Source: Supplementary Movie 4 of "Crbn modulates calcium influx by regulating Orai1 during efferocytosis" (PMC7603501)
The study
The authors use mouse phagocytes with and without Crbn, a substrate acceptor of an E3 ubiquitin ligase, to ask whether Crbn affects the uptake of apoptotic cells (efferocytosis) and whether calcium entry through CRAC channels is involved.

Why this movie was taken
It belongs to the tests with YM-58483, a CRAC channel inhibitor. Live wild-type (WT) mouse bone marrow-derived macrophages are filmed by time-lapse confocal microscopy, starting immediately after beads are added. Green is CellTracker, which fills the macrophages; red is Cy3 on 6 µm beads coated with phosphatidylserine (PS), used as stand-ins for apoptotic cells. Top row: DMSO (control). Bottom row: 10 µM YM-58483. Left: CellTracker alone; right: CellTracker and Cy3 merged. The two rows are different fields. The methods state one image every 20 s for 30 min; no clock or scale bar is visible in the frames shown, so the exact span of this file is unsure.

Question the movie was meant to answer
How do wild-type macrophages interact with the PS beads over time, with and without the inhibitor, and does the time needed for phagocytic cup closure differ?

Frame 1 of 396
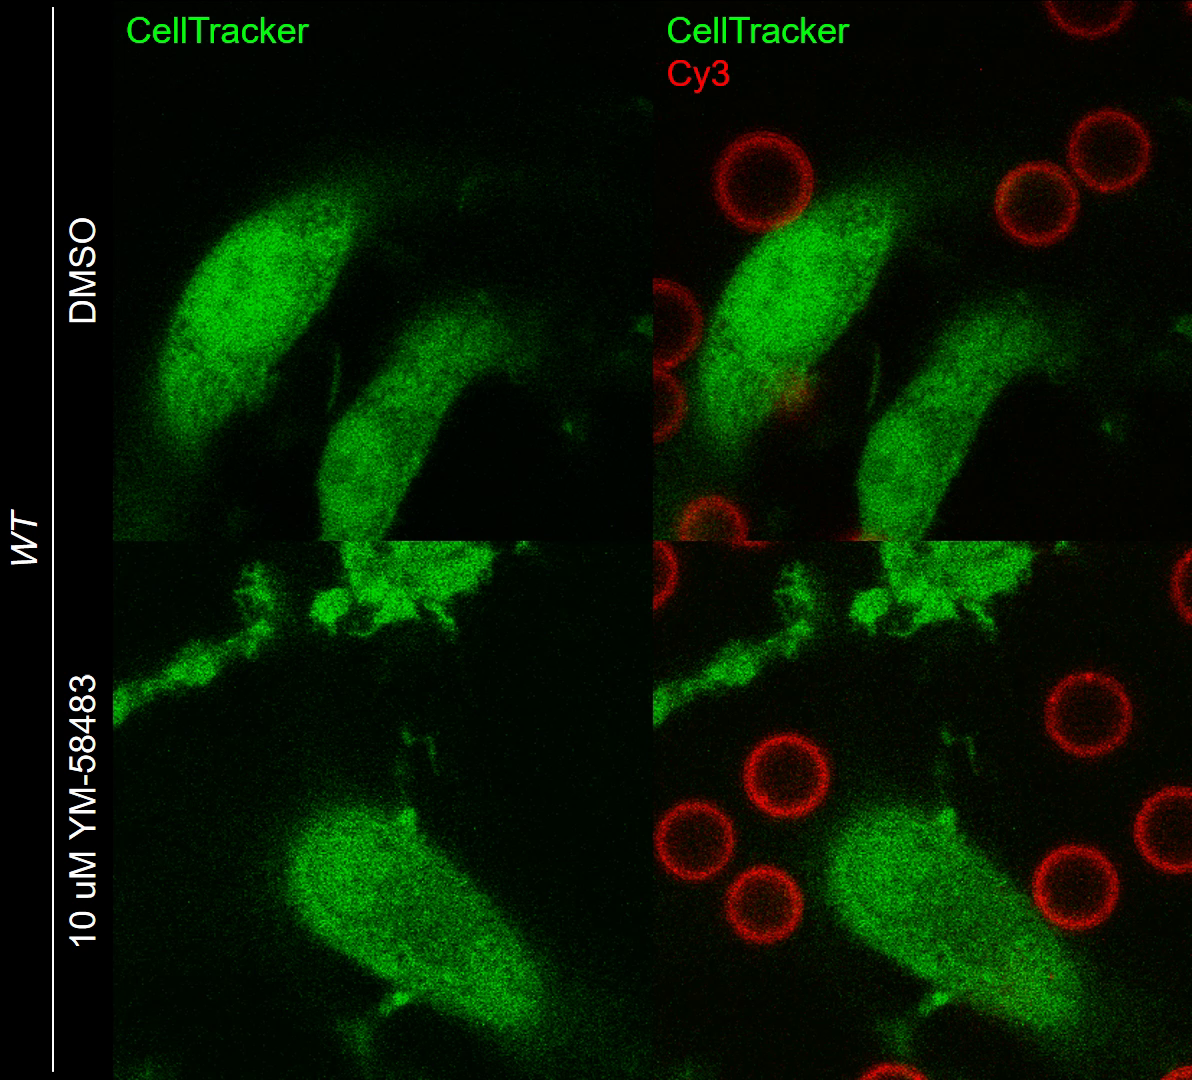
These are macrophages meeting artificial dying cells. Phosphatidylserine, which apoptotic cells expose as an "eat me" signal, coats each bead. In other work, macrophage receptors bind it directly or through bridging proteins and activate Rac, and actin then pushes membrane around the target as a cup that must seal into a phagosome. Apoptotic cells also make phagocytes empty their ER calcium stores, and STIM1 then couples to Orai1, the CRAC channel of the plasma membrane [PMC8534458]. YM-58483 blocks that entry, so the two conditions test whether cup closure depends on it. Both use wild-type cells, so Crbn itself is not varied, and neither calcium nor actin is labelled. CellTracker fills the cytoplasm, so a cup should appear as cytoplasm wrapping a Cy3 shell.

At this point the cells are at or near first contact. In DMSO, two elongated macrophages lie among beads; one bead abuts the end of one cell, a blurred Cy3 patch at that cell's flank is probably a bead out of the focal plane, and a very faint CellTracker arc already lies on one bead apart from the cell bodies. With the inhibitor, a bead touches the side of an elongated macrophage, while a neighbour already bears lobes and ruffles, so its membrane is protrusive. No in-focus bead is clearly enclosed in either condition, giving an approximate starting point for uptake.

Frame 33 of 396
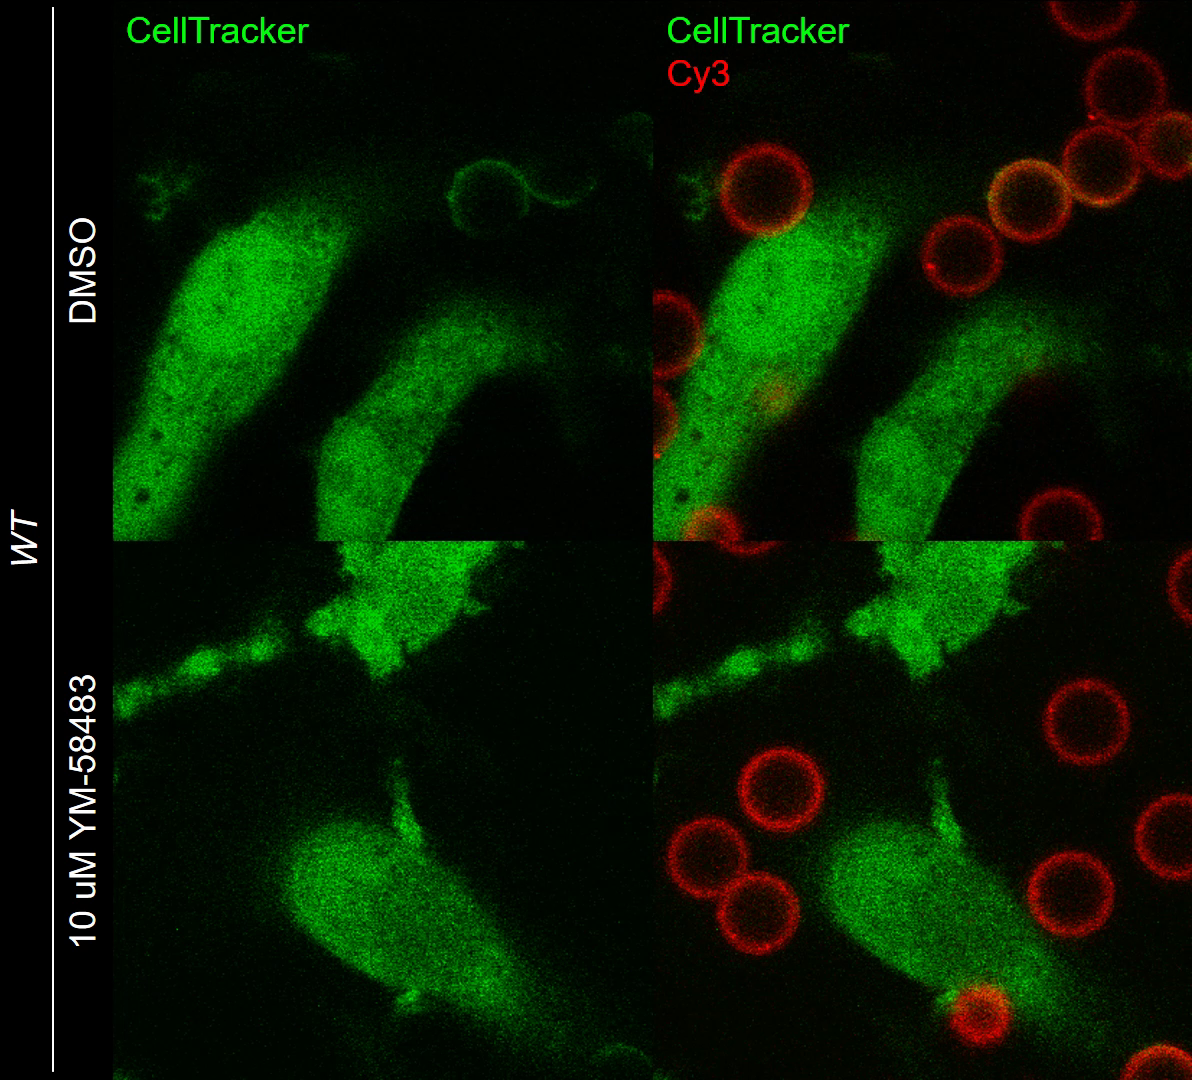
In DMSO, a macrophage is building phagocytic cups away from its cell body. CellTracker-filled cytoplasm spreads from a faint arc on one bead, apart from the two cell bodies, into a nearly complete ring, and a thin strand continues from it along the underside of the adjoining bead. The cup wall is a thin sheet, as expected if actin-driven membrane advances along the PS surface while the cell body stays back. The stalk joining this cup to its owner is not in the plane, so the owner cannot yet be named. One optical slice cannot show whether the cup has sealed above and below.

The left-hand DMSO macrophage extends its cytoplasm away from its abutting bead, where a slight CellTracker rim now hints at early wrapping. A ruffle beside it moves to its flank and disappears, probably folding back.

With YM-58483, the flank bead remains unwrapped and another comes into focus against the opposite side without a clear cup. The upper neighbour still spreads and reshapes its lobes, so the inhibitor has not stopped protrusion. Too few contacts are visible to attribute the difference to calcium entry.

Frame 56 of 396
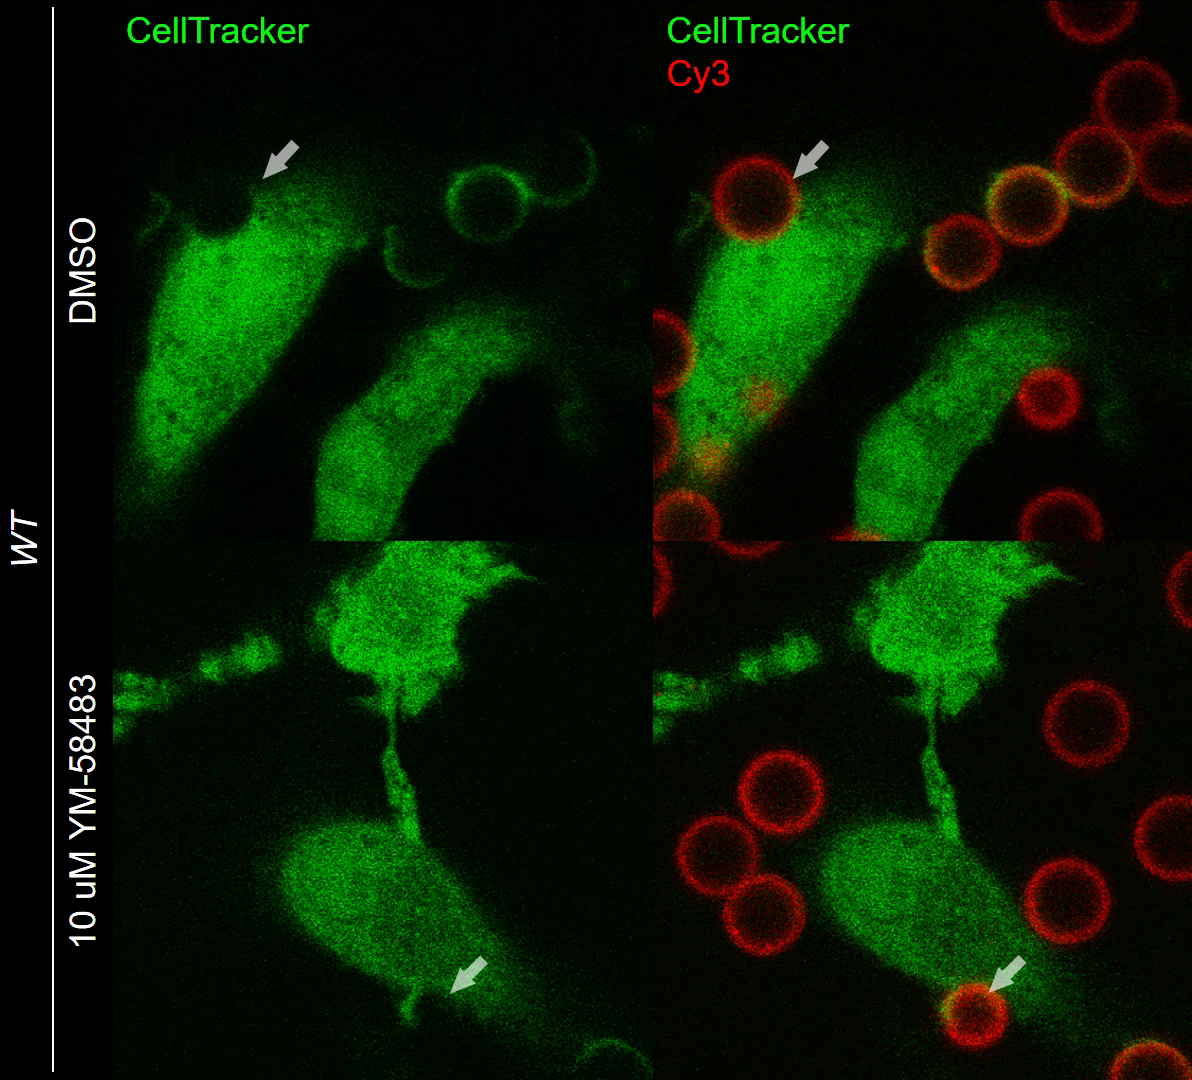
Macrophages in both conditions are now moving from contact to wrapping. In DMSO, the left-hand cell forms a cup: its front hollows from a shallow dent into a deep pocket, with cytoplasm climbing the bead's side as the opposite end of the cell withdraws. Here the cell body itself surrounds the target, probably through actin-driven rim growth guided by PS receptors.

The strand on the adjoining bead lengthens into a clear arc along that bead's edge, so one advancing sheet is lining two beads. Another arc appears late on a third bead, close to the left-hand cell's tip.

With YM-58483, the macrophage lengthens a curved protrusion along its lower bead, and CellTracker strengthens around part of another bead, so wrapping can begin despite the inhibitor. The bead on the opposite flank remains bare. A thin process now bridges the two cells, though cytoplasmic continuity is unproven. The authors' arrows mark one cup per condition; both are still open, so closure times cannot yet be compared.

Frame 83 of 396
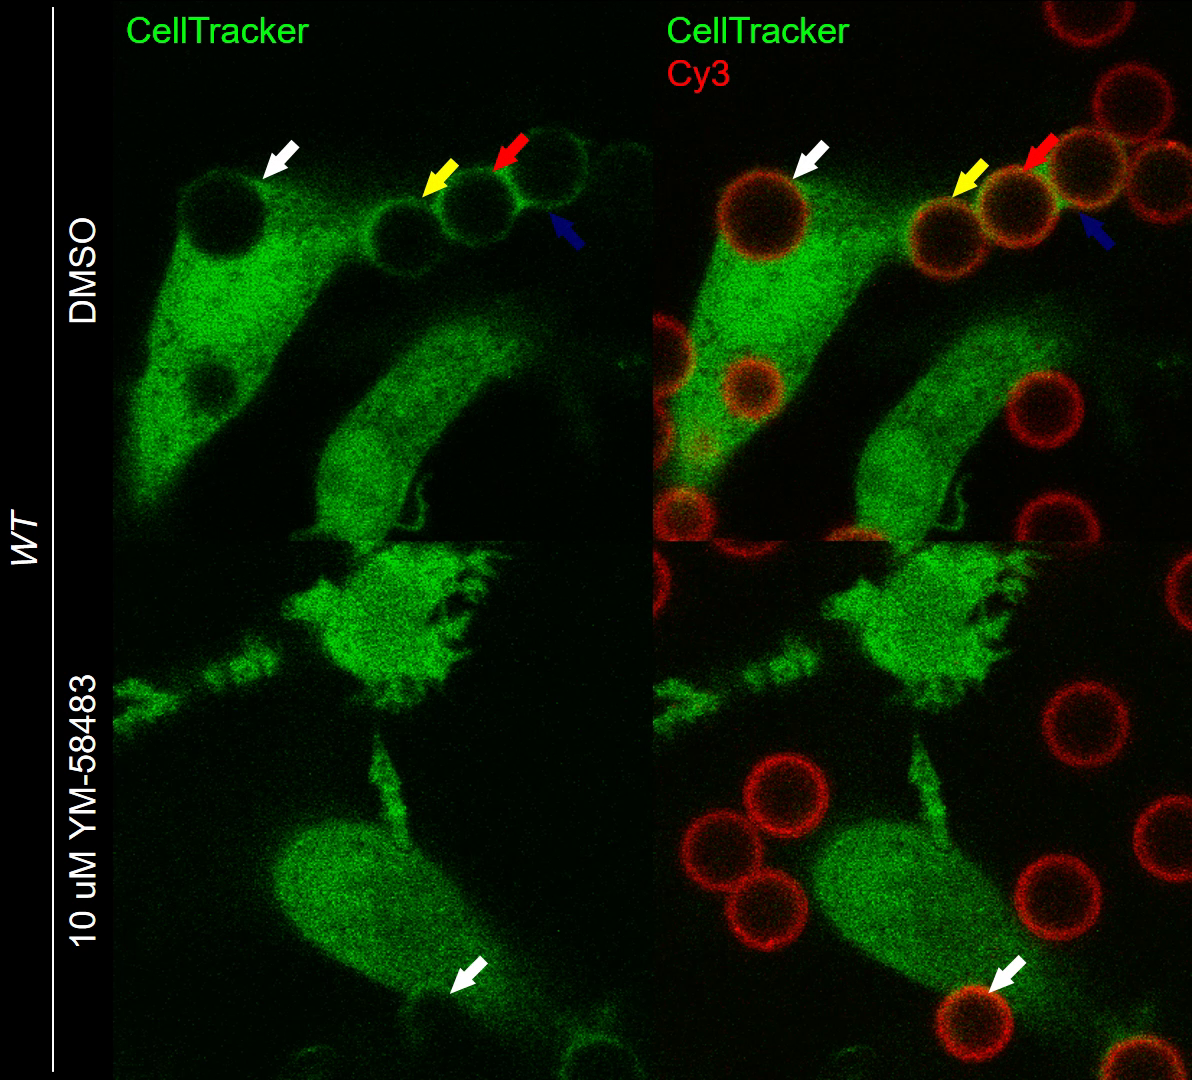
A single macrophage in DMSO is now taking on several targets at once. The left-hand cell has drawn its marked bead deep into its front, and a thin CellTracker rim now nearly encircles it. The cell's tip has also broadened and joined the cups along the neighbouring bead chain, where cytoplasm lines three beads in series. Those outlying cups therefore probably belong to this cell, fed by thin sheets partly out of plane. A further bead has come into focus as a CellTracker-free void within its rear, either a phagosome or a deep pocket still open above or below.

The other DMSO macrophage leaves its adjacent bead unwrapped but puts out a thin, curled process.

With YM-58483, the marked cup has only a faint, partial arc, though the bead's changed focal level may hide some cytoplasm. The process toward the upper cell has parted in this plane, while that cell keeps ruffling, so motility persists as this cup lags.

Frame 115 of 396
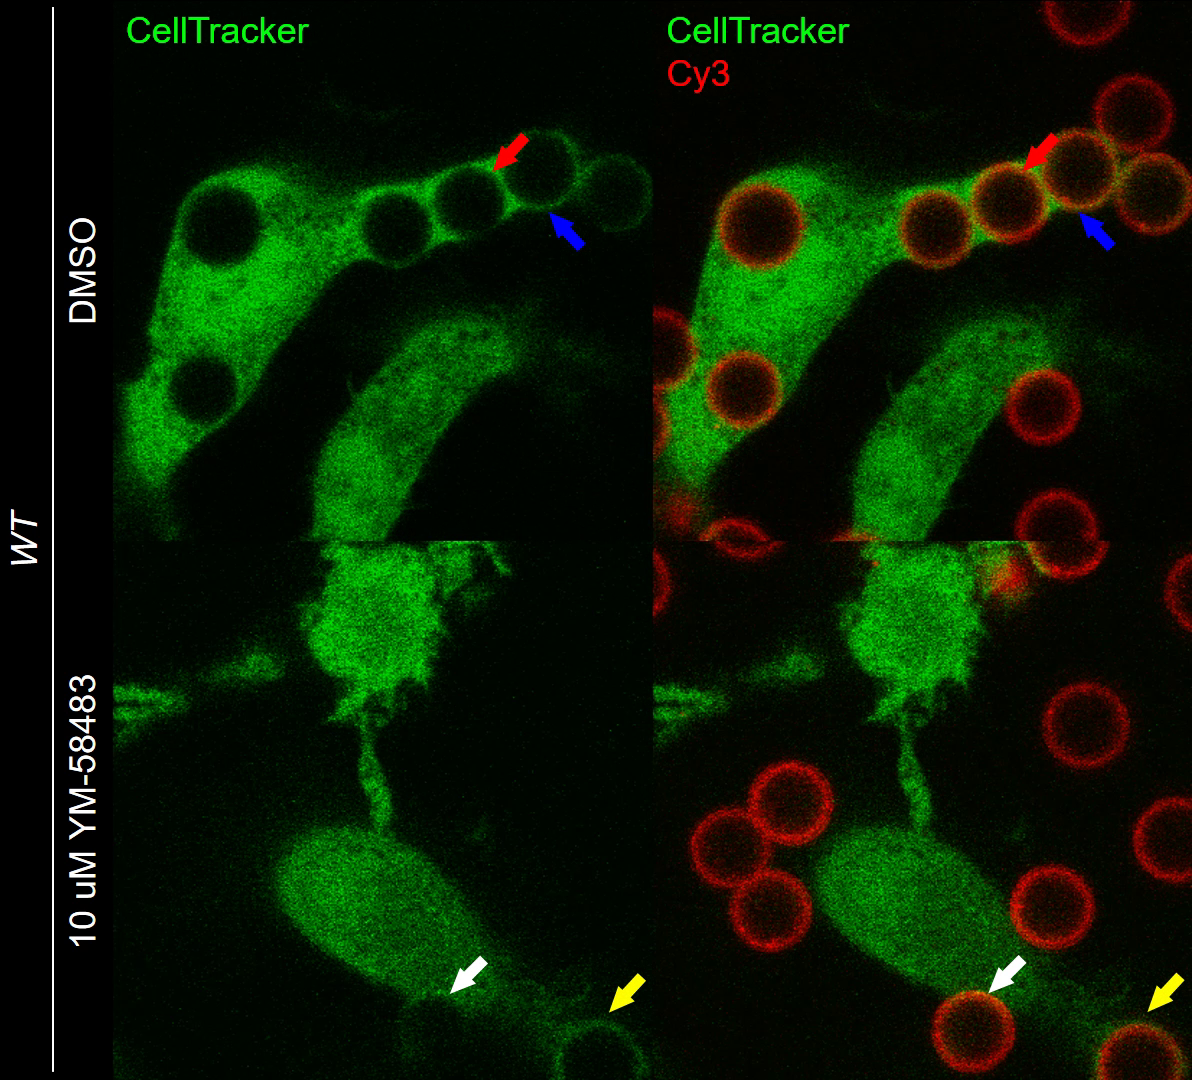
The left-hand DMSO macrophage is completing its first engulfments and working along the bead chain. The bead at its front now sits within cytoplasm that has thickened on its outer side. The authors' arrow disappears once the rim looks continuous, probably marking closure, and the first chain bead's arrow goes later. Cytoplasm broadens the neck and fills in around the first two chain beads, supporting the view that this cell feeds those cups. Thin CellTracker rims continue onto the third bead and now outline a fourth. The rear bead's widest section has come into focus inside the cell, making internalization likelier. By contrast, the other DMSO cell withdraws its curled process and still ignores its adjacent bead, so uptake varies between controls.

With YM-58483, the marked cup remains a faint arc, and a newly marked bead has only a partial visible rim. Yet the upper cell contacts an out-of-focus bead as its ruffles shrink, and the intercellular process appears to bridge again. Slow cup progress therefore coexists with motility, consistent with a requirement for calcium entry but not proof.

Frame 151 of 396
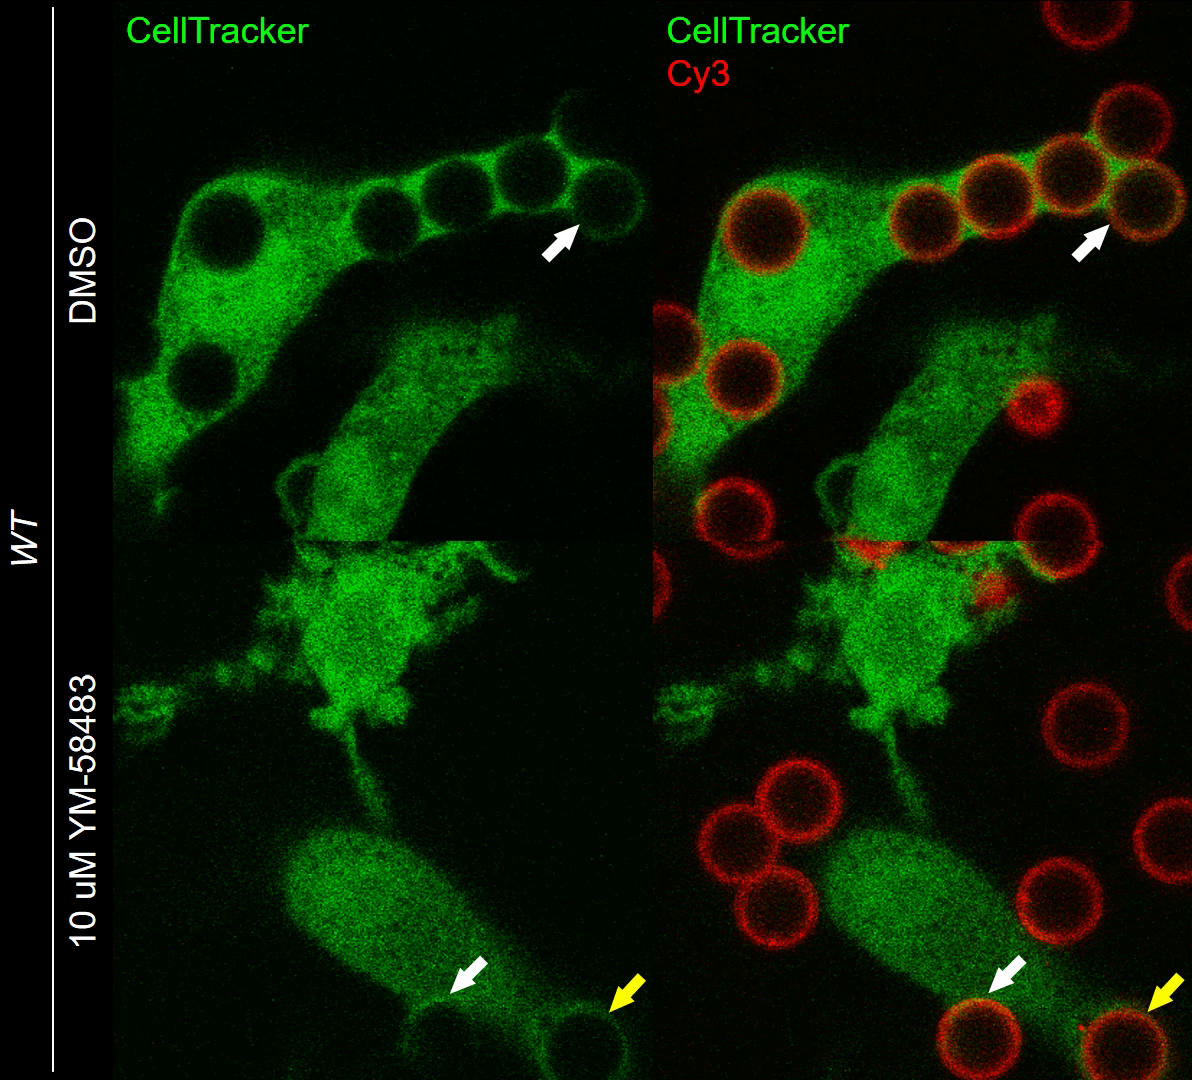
The left-hand DMSO macrophage keeps feeding on the bead chain. CellTracker-filled cytoplasm thickens around the third bead and between neighbours, and the arrows on the second and third cups disappear, suggesting closure by the authors' scoring. The fourth bead, newly marked, carries a thin, nearly complete rim, while a new arc grows from the third bead onto a fifth. Each wrapped bead thus serves as a base for the next cup, probably as actin-driven membrane follows the contiguous PS surfaces.

The other DMSO cell raises and loses one looped ruffle, then builds another lower on its flank. The second loop encloses no visible bead, so it is probably macropinocytic or exploratory. Its adjacent bead shifts out of focus rather than being engulfed.

With YM-58483, the cups do advance: the older arc strengthens along the bead's side, and cytoplasm broadens toward the second, whose rim becomes fuller. Both remain marked, supporting delayed wrapping rather than complete arrest. The upper cell ruffles vigorously again, so general protrusive failure is an unlikely cause.

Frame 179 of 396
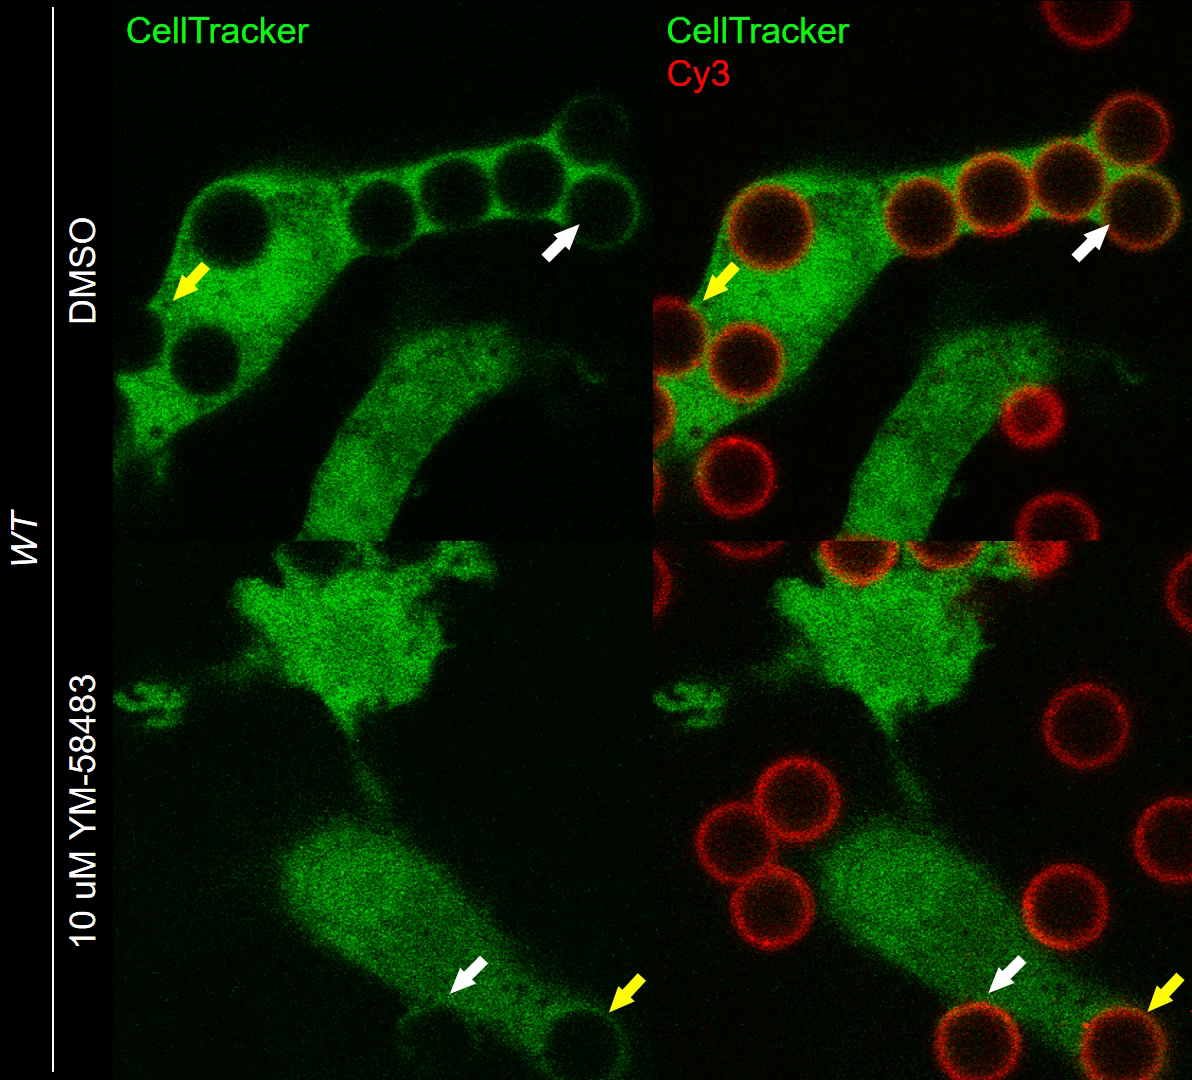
The left-hand DMSO macrophage is opening another uptake site at its rear while still working on the chain. Its edge hollows around a newly marked bead on its outer flank, with cytoplasm above and below it; the bead's far side lies outside the field, so sealing there cannot be judged. The enclosed rear bead shifts toward the cell's middle, supporting internalization. At the chain's tip, the fourth bead remains marked despite its nearly complete rim, and the thin arc on the fifth spreads along its edge. The cell can therefore still supply membrane to distant cups, perhaps from internal stores.

The other DMSO cell's empty loop collapses into its flank, consistent with a transient ruffle; its neighbouring bead returns to focus, still unwrapped.

With YM-58483, both marked cups stay open by the authors' scoring but are not static: on the first, the arc strengthens and a very faint rim starts on the bead's other side. The second is lined wherever it is in view, but part of it also lies outside the field. The upper cell draws its ruffles into a more compact body, yet its margin now shows a pocket around a bead, suggesting that inhibited cells can still shape cups and that the delay varies between contacts.

